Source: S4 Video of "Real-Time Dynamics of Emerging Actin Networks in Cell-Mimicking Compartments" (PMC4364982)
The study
The authors confine purified rabbit skeletal muscle actin filaments (no cells) in flat, flow-free, cell-sized microfluidic chambers about 0.5 µm high. A narrow channel links each chamber to a reservoir, so solutes enter and leave only by diffusion. Bundling agents (magnesium ions, PEG polymer or filamin) can be added or withdrawn stepwise while the actin is filmed.

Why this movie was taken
It covers the withdrawal step for magnesium. Long filaments (3 µM actin, about one in ten Atto488-labelled) had already been bundled with magnesium ions (50 mM in the paper's experiments). The reservoir was then switched back to the actin solution without the added bundling agent. Single panel, time-lapse epifluorescence in greyscale; brighter means more labelled actin. The round field is one circular chamber. Scale bar 2 µm. 108 frames; playback is 141x real time, but the frame interval is not stated and no clock is printed.

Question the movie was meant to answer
What happens, if anything, to the confined actin structure, its shape and its brightness distribution after the bundling agent is withdrawn?

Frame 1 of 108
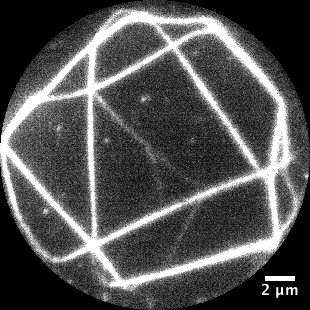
The system is purified actin filaments sealed in a flat chamber about 18 µm across and 0.5 µm deep, with no motors or membranes, so only thermal motion, filament stiffness, the walls and the ions act on it. Actin filaments are strongly negatively charged and normally repel one another. At tens of millimolar, magnesium ions gather along them, screen that charge and bridge neighbours, so filaments zip side by side into bundles. These contacts are non-covalent and might be expected to depend on magnesium staying in solution, yet bundles made on micropillars at about 10 mM mostly stayed stiff for hours after magnesium was removed (PMC4556452). The experiment now lets magnesium diffuse out through the side channel, so whether these bundles come apart is a real question.

At this point the actin is still strongly bundled. Nearly all the labelled filaments are gathered into a few thick cables, leaving the spaces between them dark. The cables run almost straight for many micrometres and turn sharply near the wall, forming a polygon with crossing chords; this suggests that they are much stiffer than single filaments, which bend thermally over about 10 µm, and that the wall forces them to fold. A few faint, blurred threads in the interior are probably single filaments or very thin bundles, still fluctuating. The cable cores are saturated on the display, so early filament loss there could go unseen.

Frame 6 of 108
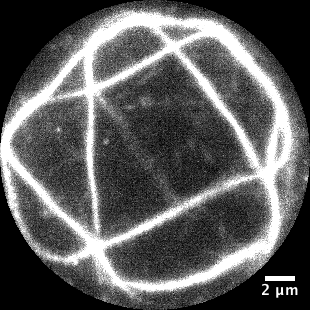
The bundles are starting to loosen, and the loss of rigidity comes before any real dispersal of filaments. At first the cables only widen and blur slightly while keeping the polygon. Then, in the last step, the sharp corners near the wall relax into arcs, the lower cable bows outward and the chords curve gently. Defocus could blur edges but could not bend straight cables.

Magnesium has probably fallen to where its bridges between filaments are failing. Bridged filaments resist bending as one rod; once they can slide past each other, stiffness drops toward the sum of the individual filaments. Weaker attraction also removes the pull that zipped them into taut, straight cables, so bending stored in the kinks can spread out along the wall. The abruptness suggests a threshold, as expected for many weak, cooperative contacts.

A haze now flanks the outer cables, probably partly released, fluctuating filaments. The main crossings persist and the centre stays dark, so most actin is still bundled.

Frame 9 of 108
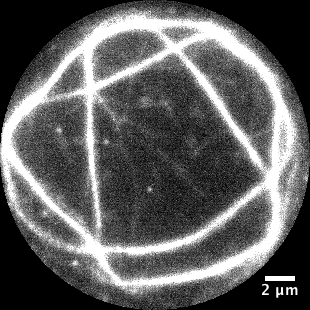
The bundled network relaxes by a sudden local release, while most of its bundles hold together. The lower chord stays nearly straight at first. Then, within one frame step, its middle swings almost 2 µm toward the wall; its right-hand part partly springs back in the next step, but the chord is still bowed at the end. At the moment of the swing the thin loop beside its far end, which had curled back sharply, opens into a gentle arc that runs smoothly into the chord.

Loop and chord are therefore probably one bundle that slid through the crossing, unloading the bending energy stored in the tight turn. That crossing acts as a contact rather than a permanent weld. A bright speck where the loop had turned stays behind, so the bundle may have been stuck there. Weaker magnesium bridging could have freed it, though chance thermal detachment is also possible.

This weakens my earlier threshold reading: the other chords remain almost straight, and the bottom wall cable, which had just bowed outward, draws partly back toward a straighter edge with a corner, so stiffness has not collapsed everywhere. Faint interior threads still change shape between frames, as fluctuating thin filaments would, but the centre has not clearly gained actin.

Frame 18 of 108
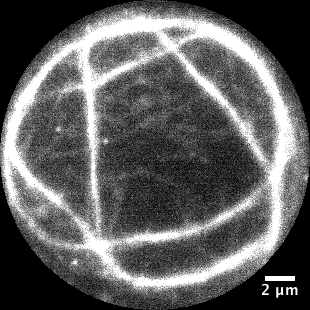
The bundles are now softening across the chamber and starting to fray, though most actin remains cabled. The outer cable gives up most of its remaining corners: its straight and slightly inward-bent stretches at upper left become one smooth arc along the wall, while the sharp lower bend rounds off, partly re-forms and rounds off again, and the lower-right corner stays angular. A confined elastic filament lowers its bending energy by spreading curvature evenly, so this fits falling magnesium letting bundled filaments slide past each other, with thermal bending still pushing the cable both ways.

The chords also bend more freely. The lower chord straightens and then bows again by about 1 µm, probably thermally. The right chord, straight before, now undulates.

Thin strands appear briefly beside the lower chord, one seeming to branch off toward the wall cable, and the upper-left chord's end fades and blurs. Faint interior threads are more widespread, so filaments are probably peeling off gradually, although some could have diffused in from the reservoir. The main crossings still hold.

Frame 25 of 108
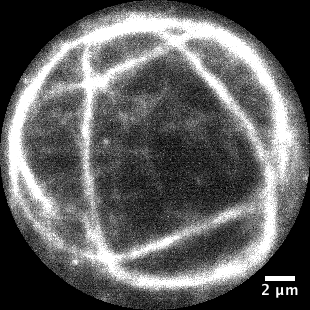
The network is now coming apart at its junctions, where bundles lay side by side, before the bundles themselves disperse. At lower left, the stretch of outer cable entering the main crossing thins and appears to split, then mostly lets go, leaving a tapered, hazy end that points inward along the wall. Contact looks partly regained for a moment before the gap reopens, so the separation is not a clean cut. The left chord, which met this junction at an angle, now curves smoothly into the lower cable.

The outer "ring" was therefore probably several overlapping bundles held by magnesium bridges, not one continuous cable. As bridging weakens, overlaps can slide or peel, letting each bundle follow a gentler curve. The right junction fits this: the upper-right cable fades out beside the right chord, which bends smoothly into the lower-right cable as its corner rounds. Breakage is possible, but fraying favours separation.

Interior threads remain faint and the centre dark, so little actin has visibly dispersed.

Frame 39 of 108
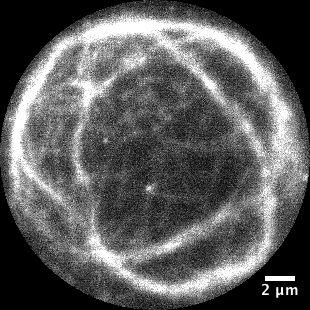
The bundles themselves are now unravelling, and the thinner chords go first. The left chord, continuous and nearly straight before, dims and frays along its lower half, then bows toward the wall and kinks. By the end only a thin strand links its thicker upper part to the lower junction. Above the upper-left crossing it splays into faint strands, and the crossing's arm toward the wall shrinks to a stub. The short upper chord also lets go of the top junction, ending in a free, brush-like tip that reaches back toward it only as faint strands.

Filaments are probably sliding apart and peeling off as magnesium bridges fail, so few remain side by side where a chord thins. Photobleaching may dim everything, but it would not explain such local thinning, or the haze and fine threads gathering between the left chord and the wall. Released filaments apparently stay near their source at first, since long ones diffuse slowly, while the centre is still mostly dark. The separation at lower left is not final either: a thin, faint strand repeatedly bridges from the loose cable end back to the junction and is lost again, so contacts can still re-form, but weakly.

The wall cables persist, though the right one is broader and less saturated. The lower chord still bows and straightens, keeping much of its bundling. Loss is therefore uneven, perhaps because thicker bundles have more contacts to break.

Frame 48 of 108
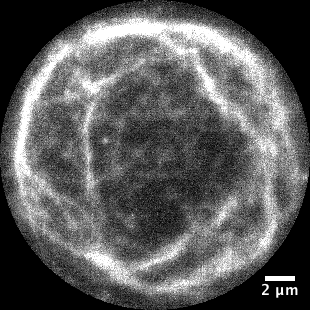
The chords are now failing at weak points along their length and losing their anchors, so unravelling has reached the bundles that had held best. The lower chord, until now well bundled, starts to ripple over a few micrometres, and a dim stretch persists between its two brighter segments. By the end its right-hand end has faded short of the right cable. The left chord's last strand to the lower junction dissolves into haze, and the right chord's upper end thins and then kinks near the wall. Such tight bends suggest that few filaments still run side by side there, probably because overlapping sub-bundles are sliding apart as magnesium bridging fails.

The lower and right wall cables spread into broad, dimmer bands, with haze filling the gap beside the lower chord; bleaching alone would not widen them. The upper-left wall cables stay compact, although a gap opens between them. Thickness alone therefore explains the uneven loss poorly. Released filaments still seem to linger near the wall, as the centre remains dark.

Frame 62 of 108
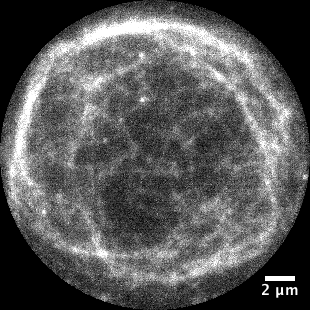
The chords have largely dissolved, and the filaments they release begin to fill the chamber's interior. The lower chord breaks into two segments, which fade within a few frames into a diffuse meshwork beside the lower-right wall. The left chord holds slightly longer, then wavers and thins to faint, wandering strands. With few magnesium bridges left, their filaments probably separate and fluctuate individually. Faint threads had flickered in the centre from the start, but the centre now gains actin as well, rising from about 0.43 to 0.52 of the brightness of the outer zone. The focus sharpens part-way through, which makes single threads easier to see, so the brightness gain is the safer sign of spreading.

The right chord survives, but thins and bends from a straight line into an arc nearly parallel to the wall, as expected of a softened bundle. The wall cables also dim and lose much of their saturated core, though bleaching could contribute. The upper-left gap fills again, so that separation was not lasting. The remaining rim need not be bundled: long, semiflexible filaments can lower their bending energy by curving along the wall, so confinement alone could keep some actin there.

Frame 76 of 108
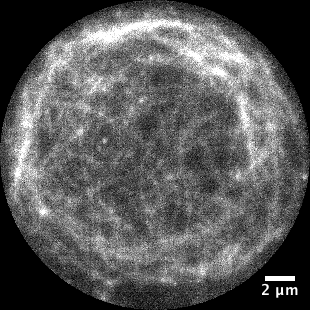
The wall cables, already widened and dimmed along the right and bottom, now break up, and the chamber is moving from a few cables toward a loose, fluctuating mesh. The lower wall cable separates into strands and then a broad, faint band centred about 3 µm inside the wall, near where the lower chord used to lie. The left cable, compact until late in this interval, splits into roughly parallel strands and dims, so my earlier picture of resistant upper-left cables meant delay, not stability. The top arc keeps the brightest core, though it has become patchy.

The right chord loses its lower half, which fades into haze near the wall. Its surviving upper part ends in a sharp hook, a bend that probably only a few remaining filaments could make.

Thin threads cross the centre and change position and orientation between frames, including a nearly straight one several micrometres long that appears and is then gone. They are probably single filaments or very thin bundles moving thermally, with little magnesium left to rejoin them. The centre rises from about half to about 0.7 of the brightness of the outer zone, so actin is redistributing; bleaching alone would not produce this gain.

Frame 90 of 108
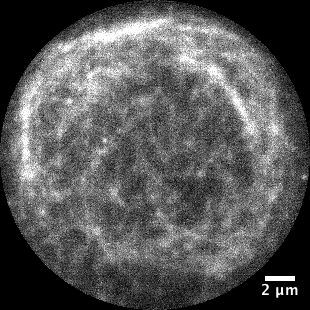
The system is now a fluctuating mesh of loose filaments around a few residual bundles, and net unbundling has slowed. Fine threads fill much of the interior and rearrange between frames, with the dark gaps among them opening and closing elsewhere. This is expected of mostly unbridged filaments moving thermally and hindered by their neighbours.

The remaining bundles change reversibly. The right chord's hook straightens at once, and a thin continuation toward the lower right reappears; the chord then fades almost into the mesh and returns as a compact arc. The left cable closes up again before it wavers and shortens late on, so the split I described was not lasting. Filaments probably still align and separate side by side, perhaps through weak residual bridging, although slight defocus could mimic some fading.

The top arc stays brightest. Along the bottom, the hazy band lies a few micrometres inside the wall, leaving the edge dark, so wall-hugging by bent filaments cannot explain the whole rim. Actin is still unevenly distributed.

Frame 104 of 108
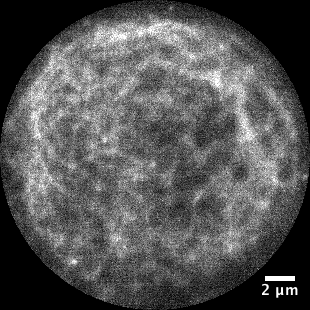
The last bundles are loosening into the mesh, so the system is approaching a dispersed state, though it has not fully reached one. The top arc and left cable, still compact at the start, loosen in a back-and-forth way: the left cable spreads into strands, tightens again and spreads once more, and by the end both are broad bands of loosely aligned strands with little continuous bright core. The right chord dims and breaks into patches, then reappears wider, bent and branched, which suggests a changing group of roughly parallel filaments rather than one tightly bridged rod.

Filaments also spread into the dark zone along the bottom, where threads and haze now approach the wall. The band I described inside that wall was therefore a passing stage of redistribution. The centre now reaches almost 0.9 of the brightness of the outer zone.

The upper and side rim is still brighter, and the right of centre stays darker. This need not be a memory of the bundles: in the paper's movie of magnesium addition, actin that is not yet bundled already lies mostly along the rim and more toward the top than the bottom. Alignment along the curved wall may favour this, and weak residual magnesium bridging cannot be excluded. Magnesium bundling thus looks largely reversible.

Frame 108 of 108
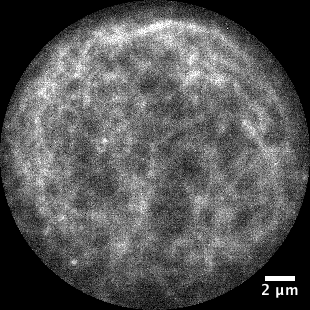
The system ends as a fluctuating mesh in which filaments still gather side by side and separate again, while actin goes on evening out slightly between rim and centre. The right chord's remnant rearranges at every step: an arc, then a nearly straight diagonal strand, and finally a short segment. The left cable tightens and spreads twice, and the top arc draws into a narrow, continuous strand, so the coreless bands I described were not final. Such quick reversals suggest thermal motion of loosely aligned filaments, perhaps with weak residual magnesium bridging, although slight defocus could blur some strands.

Threads now also cross the dark area right of centre, which evens out the interior; the centre reaches about 0.93 of the brightness of the outer zone. One compact speck near the lower-left wall stays put while everything around it moves, and another shows at one fixed spot in most frames, so both are probably stuck to the chamber surface.

Over the whole movie, the stiff polygon of cables is lost and actin spreads through most of the chamber, so magnesium bundling is largely reversible. The upper rim stays brighter, but actin that is not yet bundled also favours the rim in the paper's movie of magnesium addition, so this does not by itself show incomplete unbundling.

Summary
Magnesium ions screen the negative charge of actin filaments and bridge them into bundles. In frame 1 nearly all the labelled actin lies in thick, stiff cables that form a polygon with crossing chords. After withdrawal, magnesium probably diffuses out and these weak contacts fail in stages. The cables soften first: from frame 6 the polygon's corners relax, partly re-form and relax again, and by frame 18 most have become arcs along the wall, though most actin is still bundled. Junctions slide and separate around frame 25. The chords then fray, with the left and lower ones dissolving between about frames 39 and 62, while the right and lower wall cables widen and dim. The lower wall cable breaks up and the left one splits by frame 76. The centre gains actin gradually, from about 0.43 of the brightness of the outer zone at frame 48 to 0.52 at frame 62, 0.69 at frame 76 and 0.93 at frame 108. From frame 90 onward, a mesh of filaments fluctuates thermally around a few remnants that gather and separate again. The frame interval is unknown, so these stages cannot be given in seconds.

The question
The confined actin does change: the bundles come apart and their filaments spread through the chamber. The polygon rounds into arcs (frames 1 to 18), the chords fray and dissolve (39 to 62), the wall cables break up (by 76), and labelled actin moves from a few intense cables to a mostly diffuse mesh (108). Bleaching could dim the cables but could not brighten the dark interior. The movie therefore answers clearly that bundling is largely reversible. The uneven rim at the end is weak evidence against full reversal, because the paper's movie of magnesium addition starts with largely unbundled actin that is even more rim-bound (centre about 0.74 of the outer zone) and also brighter toward the top. Completeness stays open, because transient strands remain, cable cores were saturated early, and magnesium itself is not shown.

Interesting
First, most cable corners round off by frame 18, before most filaments disperse. Magnesium loss may free filaments to slide before they separate. I am fairly confident of the order, less of the mechanism. Stepwise magnesium reduction, with unsaturated imaging of bending fluctuations and bundle intensity, would test it.

Second, bundles fail unevenly: the left and lower chords and the right and lower wall cables disperse before the top arc (frames 48 to 76). Bundle size, curvature or distance from the channel could matter, although free magnesium should even out across 18 µm within about a second. The pattern is clear but the cause uncertain. Comparing many chambers with known channel positions would help.

Third, reversal here contrasts with filaments held on micropillars, where most bundles made with 10 to 12 mM magnesium stayed stiff three hours after a chelator rinse, and trapped ions were proposed (PMC4556452). Free filament ends that can slide and peel in the chamber, unlike filaments bound to pillars, might explain the difference, but that is a guess. The strands that still form and dissolve at frames 90 to 108, mostly near the upper rim, could reflect trapped magnesium, wall-induced alignment or crowding. Longer recording, a chelator and never-bundled controls in the same chamber would separate these.

